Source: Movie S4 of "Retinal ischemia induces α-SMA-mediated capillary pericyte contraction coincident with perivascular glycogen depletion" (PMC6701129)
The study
The authors block the central retinal artery of living, anaesthetised mice, in some cases reopen it, and examine the retinal microvessels and their pericytes in vivo and in fixed retinas.

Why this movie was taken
It is one of a set of adaptive optics scanning light ophthalmoscopy (AOSLO) movies of retinal vessels before occlusion and after reopening. This one shows microvessels of an NG2-DsRed mouse 10 min after the artery was reopened; for AOSLO the artery was tied with a suture, then released. Single merged panel. Red: DsRed in pericytes, a sum of 1000 registered frames, so not a live signal. Green: blood flow, pseudo-coloured from the motion of red blood cells in near-infrared light; vessel walls are not labelled, so a vessel without moving cells gives no green. AOSLO captures at 25 frames per second; the movie's playback timing is not stated. White arrowheads in some frames were added by the authors. Scale bar 10 µm.

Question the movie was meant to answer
After the artery is reopened, what is blood flow like in the microvessels, and how does it relate to pericyte positions?

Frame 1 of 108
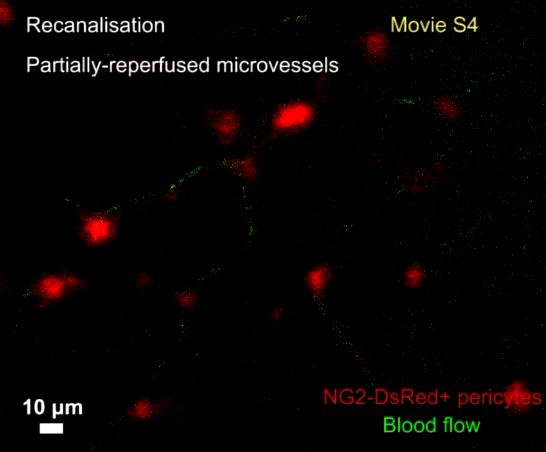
Ten minutes after the artery was reopened, this retinal capillary bed is carrying red cells again in some stretches, but the flow signal is sparse and patchy. Capillaries are endothelial tubes, often narrower than a red cell, so cells squeeze through in single file. Pericytes sit on the outer wall, with bulging cell bodies and thin processes that run along or around the tube. In other work, pericytes adjust capillary diameter, and in brain and retina ischaemia can make them constrict and hold capillaries narrow even after the feeding artery opens. The experiment asks whether that happens here.

Moving red cells trace one branching capillary in short, broken segments. It passes alongside a bright pericyte soma and reaches another at a junction, where a side branch also carries cells. Fainter fragments lie near other somata, while several pericytes have no clear flow beside them. Those vessels may be blocked, carrying only plasma, between passing cells, or outside the focal plane; unlabelled walls leave these possibilities open. Gaps near somata could be constrictions, but some flow also runs right past pericytes, so position alone does not predict a block. The DsRed image is an average, so it locates pericytes without showing contraction. Later frames can test whether the gaps persist.

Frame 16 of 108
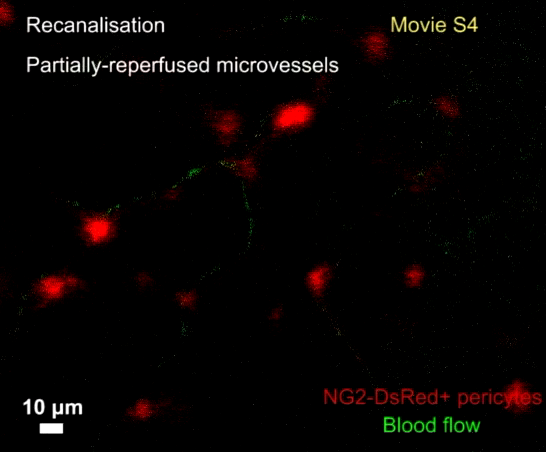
Red cells keep travelling through the same few capillaries, and some of the earlier gaps now look like spaces between passing cells rather than blocks. The side branch leaving the junction pericyte shows this best: its signal comes and goes in pieces, and now runs farther round the bend toward the fragment beside the next pericyte. The two are probably one vessel, although the roughly 10 µm between them stays empty, so cells cross it unseen or not at all. Signal also recurs just beyond that pericyte, so cells probably get past it, although the short stretch at the soma stays faint.

A sparse trail also recurs between the junction and the bright pericyte above it, suggesting a third arm that cells enter only occasionally. The stretch just before the junction stays the strongest; more cells or better focus could explain that, so it need not mean faster flow. Several other pericytes still lack clear flow beside them. Perfusion therefore remains uneven, with no sign of a lasting recovery or a new stall over this short interval.

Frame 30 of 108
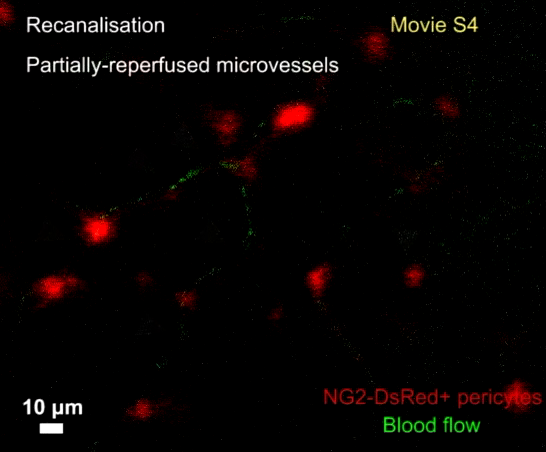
The capillary network holds the same uneven perfusion: red cells keep to the routes already open, with no new branch clearly recruited and none lost. The stretch between the bright pericyte and the junction carries signal in nearly every frame, so its supply is fairly steady. The side branch is more intermittent. Its signal gathers at the bend, thins, then reappears in pieces, probably because few cells enter it at a time.

Two places bear on the pericyte question. Flow specks briefly reach the soma at the far end of the side branch, and signal recurs beyond it, which strengthens the case that this pericyte is not a complete block. The short dark gap just before the junction persists, but strong signal continues on both sides and a few faint specks fall inside it. That argues against a complete plug and leaves two explanations level: a lumen narrow enough to hide most cells, or a short dip out of focus. Neither lumen width nor wall is visible at either site.

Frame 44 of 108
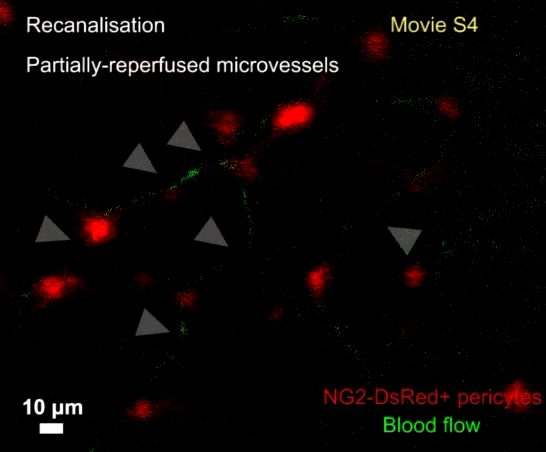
Perfusion stays partial and uneven. The junction capillary still carries red cells throughout, but their track changes along its length: about 2 µm wide near the junction, then 1 to 1.5 µm and several times weaker past a small, faint pericyte toward the bright one. The step recurs at the same place, so a narrower lumen beside that pericyte is plausible, though fewer cells in focus would look similar. Specks continue beyond the bright pericyte, so cells probably get past it too.

The side branch stays intermittent. Signal returns repeatedly just beyond its far pericyte while the stretch at the soma remains faint, which fits restricted passage better than complete obstruction. A thin trail also leaves the central pericyte intermittently.

The authors' arrowheads, now fading in, point at places where flow stops or thins: the gap before the junction, the step beside the small faint pericyte, the edge of the bright pericyte, the empty stretch past the side branch's bend, and the end of the signal beyond the far pericyte. The tip of the sixth, across the field, aims at an empty stretch between a flow fragment beside a faint pericyte and an isolated flow spot, probably one interrupted capillary. Not every marked site lies at a soma: the stretch past the bend is about 25 µm from the nearest clear one.

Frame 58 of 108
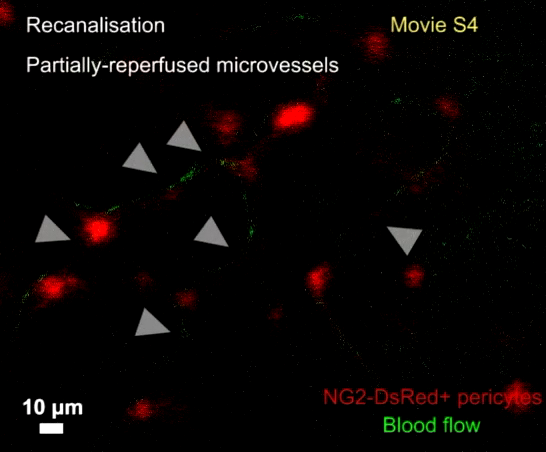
Perfusion stays partial, with no clear recovery or new block, but red cells keep appearing on both sides of the bright pericyte at the end of the junction capillary. Signal recurs along the two arms that meet at the upper edge of its soma, so cells probably get past it and this pericyte is not shutting that route. Scattered signal also lies over the soma and stops at its far edge, where an arrowhead points, so a further arm may end there, through constriction or by leaving the focal plane.

The stretch beside the small faint pericyte stays sparse, and now almost empty, while cells keep appearing before and after it. If no branch leaves there, the same number of cells must cross each part over time. A narrower lumen would make them speed up and pass in thin single file, leaving less signal, which fits mild constriction; a dip out of focus would look the same.

In the side branch, cells gather at the bend again while signal beyond its far pericyte fades, probably reflecting uneven cell delivery rather than a new stall. Specks also recur along the outer edge of the lower bright pericyte, so a capillary there probably carries occasional cells. The marked stretch across the field stays empty.

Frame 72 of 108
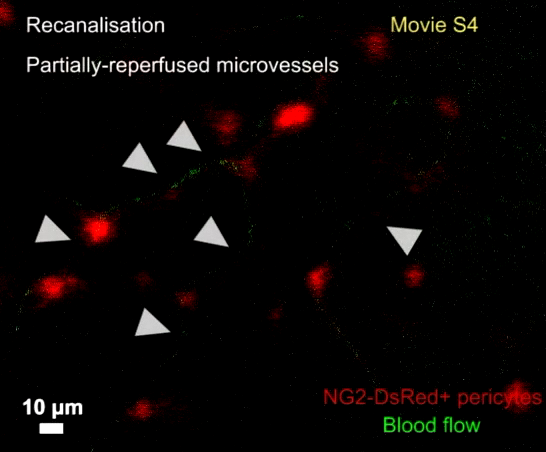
Red cells still reach only part of this bed, and the two suspect segments of the junction capillary now look different. Sparse cells recur beside the small faint pericyte, refilling the stretch that had almost emptied, so that segment is open. The gap just before the junction keeps only a few faint specks, no more than it showed earlier; they hint at rare passage but do not show the gap filling. Both sites remain weaker than their neighbours, as expected if cells squeeze through a narrowed lumen in thin single file, or if the vessel dips out of focus.

The side branch fills and thins again: signal returned between its bend and the far pericyte, at that soma and just beyond it, then faded almost everywhere along the branch. That supports uneven cell delivery, perhaps from how cells divide at the junction, over a new stall at this pericyte. The stretch just past the bend stayed empty even while signal returned on both sides. The central pericyte's thin trail persists, and the marked stretch across the field is still empty.

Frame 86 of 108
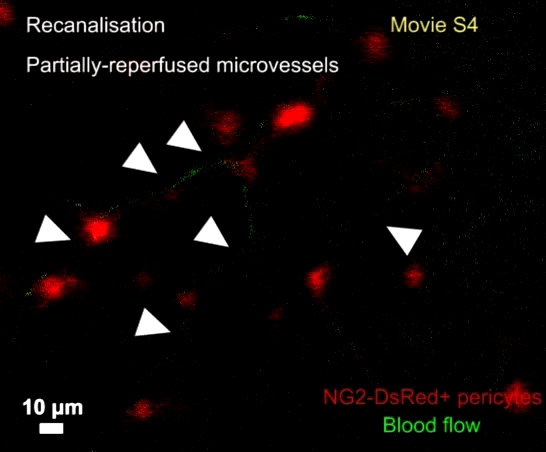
Perfusion stays partial, and delivery of red cells still fluctuates along the open routes. The side branch refills down to its bend, and cells recur at its far pericyte and just beyond, before that distal part fades almost completely. This repeat supports intermittent supply through a passable segment.

The broad stretch before the junction and the bend of the side branch look fuller together twice. A shared upstream fluctuation could do that, but the stretch at the bright pericyte and the signal at the junction do not follow, so chance or uneven cell traffic explains it as well as a pressure pulse.

Cells briefly form an almost continuous thin track past the small faint pericyte to the bright one, then thin out again. In the gap before the junction, faint specks twice line up between the stronger stretches, which suggests that occasional cells cross it. The fixed sites of weak signal, here and beside the faint pericyte, still fit narrowed but open lumens, or dips out of focus. The central pericyte's trail recurs, then nearly vanishes, while the marked stretch across the field stays empty.

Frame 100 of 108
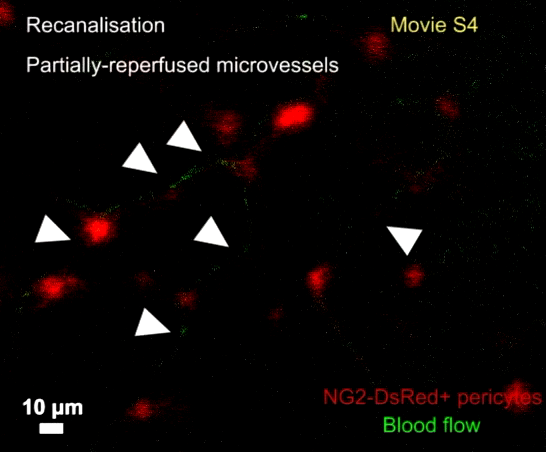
Perfusion is still partial, with the same routes open and red-cell traffic rising and falling along them. The junction capillary and the side branch are both fuller early in this interval and both thin later. The junction capillary then regains signal while the side branch stays sparse near the junction, so any shared cause explains only part of this; uneven cell traffic at the junction probably contributes. Flow direction is not resolved, so the branches could equally divide or converge there.

In the side branch, scattered cells now lie at the bend and its lower end, next to the far pericyte's near side, and beyond that pericyte, which again supports a passable vessel at the soma. The stretch just past the bend stays empty. Beside the small faint pericyte the track remains thin, and the gap before the junction stays nearly empty. Their fixed positions fit local narrowing better than random spacing of cells, but defocus remains possible. The marked stretch across the field is also still empty.

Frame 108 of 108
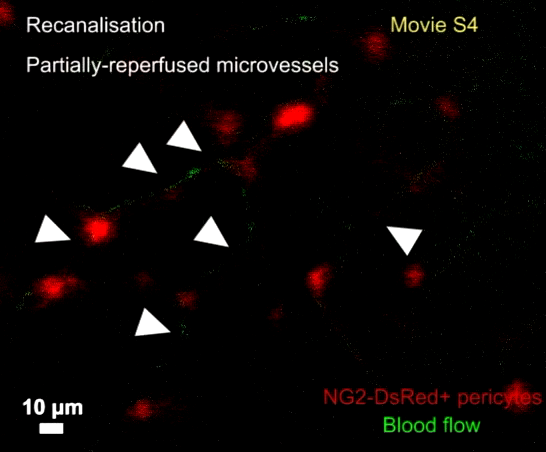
The bed ends as it began, partially reperfused, with red cells still moving through the same few capillaries, though less densely in some. From the first third of the movie to the last, signal fell by about a quarter in the broad stretch before the junction, a third at the side branch's bend and nearly half between the bend and the far pericyte, while the stretch at the bright pericyte held steady. Fewer cells may now enter the side branch, or focus may have drifted. Beyond its far pericyte signal still fades and returns, so that segment remains passable.

Past the small faint pericyte, cells again form a thin, nearly continuous track, so that segment is open though probably narrow. In the gap before the junction, faint specks now line up more clearly than before, then vanish. Occasional cells therefore probably cross it, and chance spacing cannot explain why it is otherwise empty. Its centre lies about 10 µm from the edge of the nearest clear soma, but a faint DsRed streak reaches its border, so a pericyte process could be narrowing the vessel; defocus remains possible.

Overall, some weak sites lie beside pericytes, others lie away from somata, and cells pass some pericytes readily. This fits local pericyte constriction without proving it. The empty stretches past the bend and across the field never filled.

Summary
Retinal capillaries carry red cells in single file, with pericytes on their outer walls able to set lumen width. Ten minutes after the artery was reopened, this bed was only partly perfused, and it stayed so throughout. The movie's time scale is unstated, so I give frame numbers. At frame 1, cells moved along the junction capillary past the bright pericyte, along the side branch, and in scattered fragments elsewhere. By frame 30 the junction capillary was supplied steadily and the side branch intermittently, with a dark gap just before the junction and another past the side branch's bend. At frame 58 the stretch beside the small faint pericyte was almost empty, while cells appeared on both sides of it; by frame 72 it carried sparse cells again. Faint specks crossed the gap before the junction around frames 80, 86 and most clearly 102, but the gap past the bend never filled. No route was clearly gained or lost, though signal at the side branch's bend fell by about a third from the first third of the movie to the last, and nearly halved farther along.

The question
The movie answers it partly. Flow is incomplete and uneven: cells move through a few capillaries, with weak or empty stretches at fixed places (frames 1, 30, 58, 86 and 108). The authors' six arrowheads point at such places. Some lie at pericytes: the step beside the small faint one, the edge of the bright one, and close beyond the side branch's far pericyte. Others do not: the gap before the junction is about 10 µm from the edge of a clear soma, and the empty stretches past the bend and across the field are 20 µm or more away. Cells also pass the bright pericyte and reach the junction pericyte, so a pericyte's presence alone does not predict a block. In companion movies of other fields, capillaries before occlusion carry longer, more continuous tracks, although some still fade out at somata, while a non-reperfused field shows no capillary tracks. So the interruptions here fit impaired reperfusion with local constriction, but do not prove it: lumen width is not measured, defocus remains possible, and this field was not shown before occlusion.

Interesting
1. Two flow gaps lie away from clear somata: one of about 6 µm before the junction, with a faint pericyte process at its border, and one of about 10 µm past the bend, some 25 µm from any clear soma. In mouse cortex, capillary blocks after ischaemia lay on average 7 µm from a soma, where constriction was greatest (PMC9057602), so these gaps may have another cause, such as a process, a stalled white cell or a dip between vascular layers. Confidence that the gaps are fixed is high; in their cause, low. Through-focus imaging, then staining of pericytes, white cells and vessel walls in the same retina, would separate these.

2. Neighbouring stretches rise and fall mostly independently, even along one capillary, while the side branch declines slowly. Sparse, irregular cell traffic probably causes the quick changes rather than a shared pressure pulse; fewer cells entering or drifting focus could cause the decline. Confidence is moderate for the independence and low for the cause. Fast line scans of both branches with heartbeat recording would test it.

3. The central pericyte has an intermittent cell trail on one side of its soma; on the other, flow reappears only as an isolated spot more than 20 µm away, then as a fragment beyond an empty stretch that an arrowhead marks. These may be one capillary interrupted twice, or a vessel weaving between retinal layers. Confidence in the pieces is moderate; that they are one vessel, low. A plasma dye with a depth stack would show the vessel's path, and a pre-occlusion recording would show whether the pattern is new.

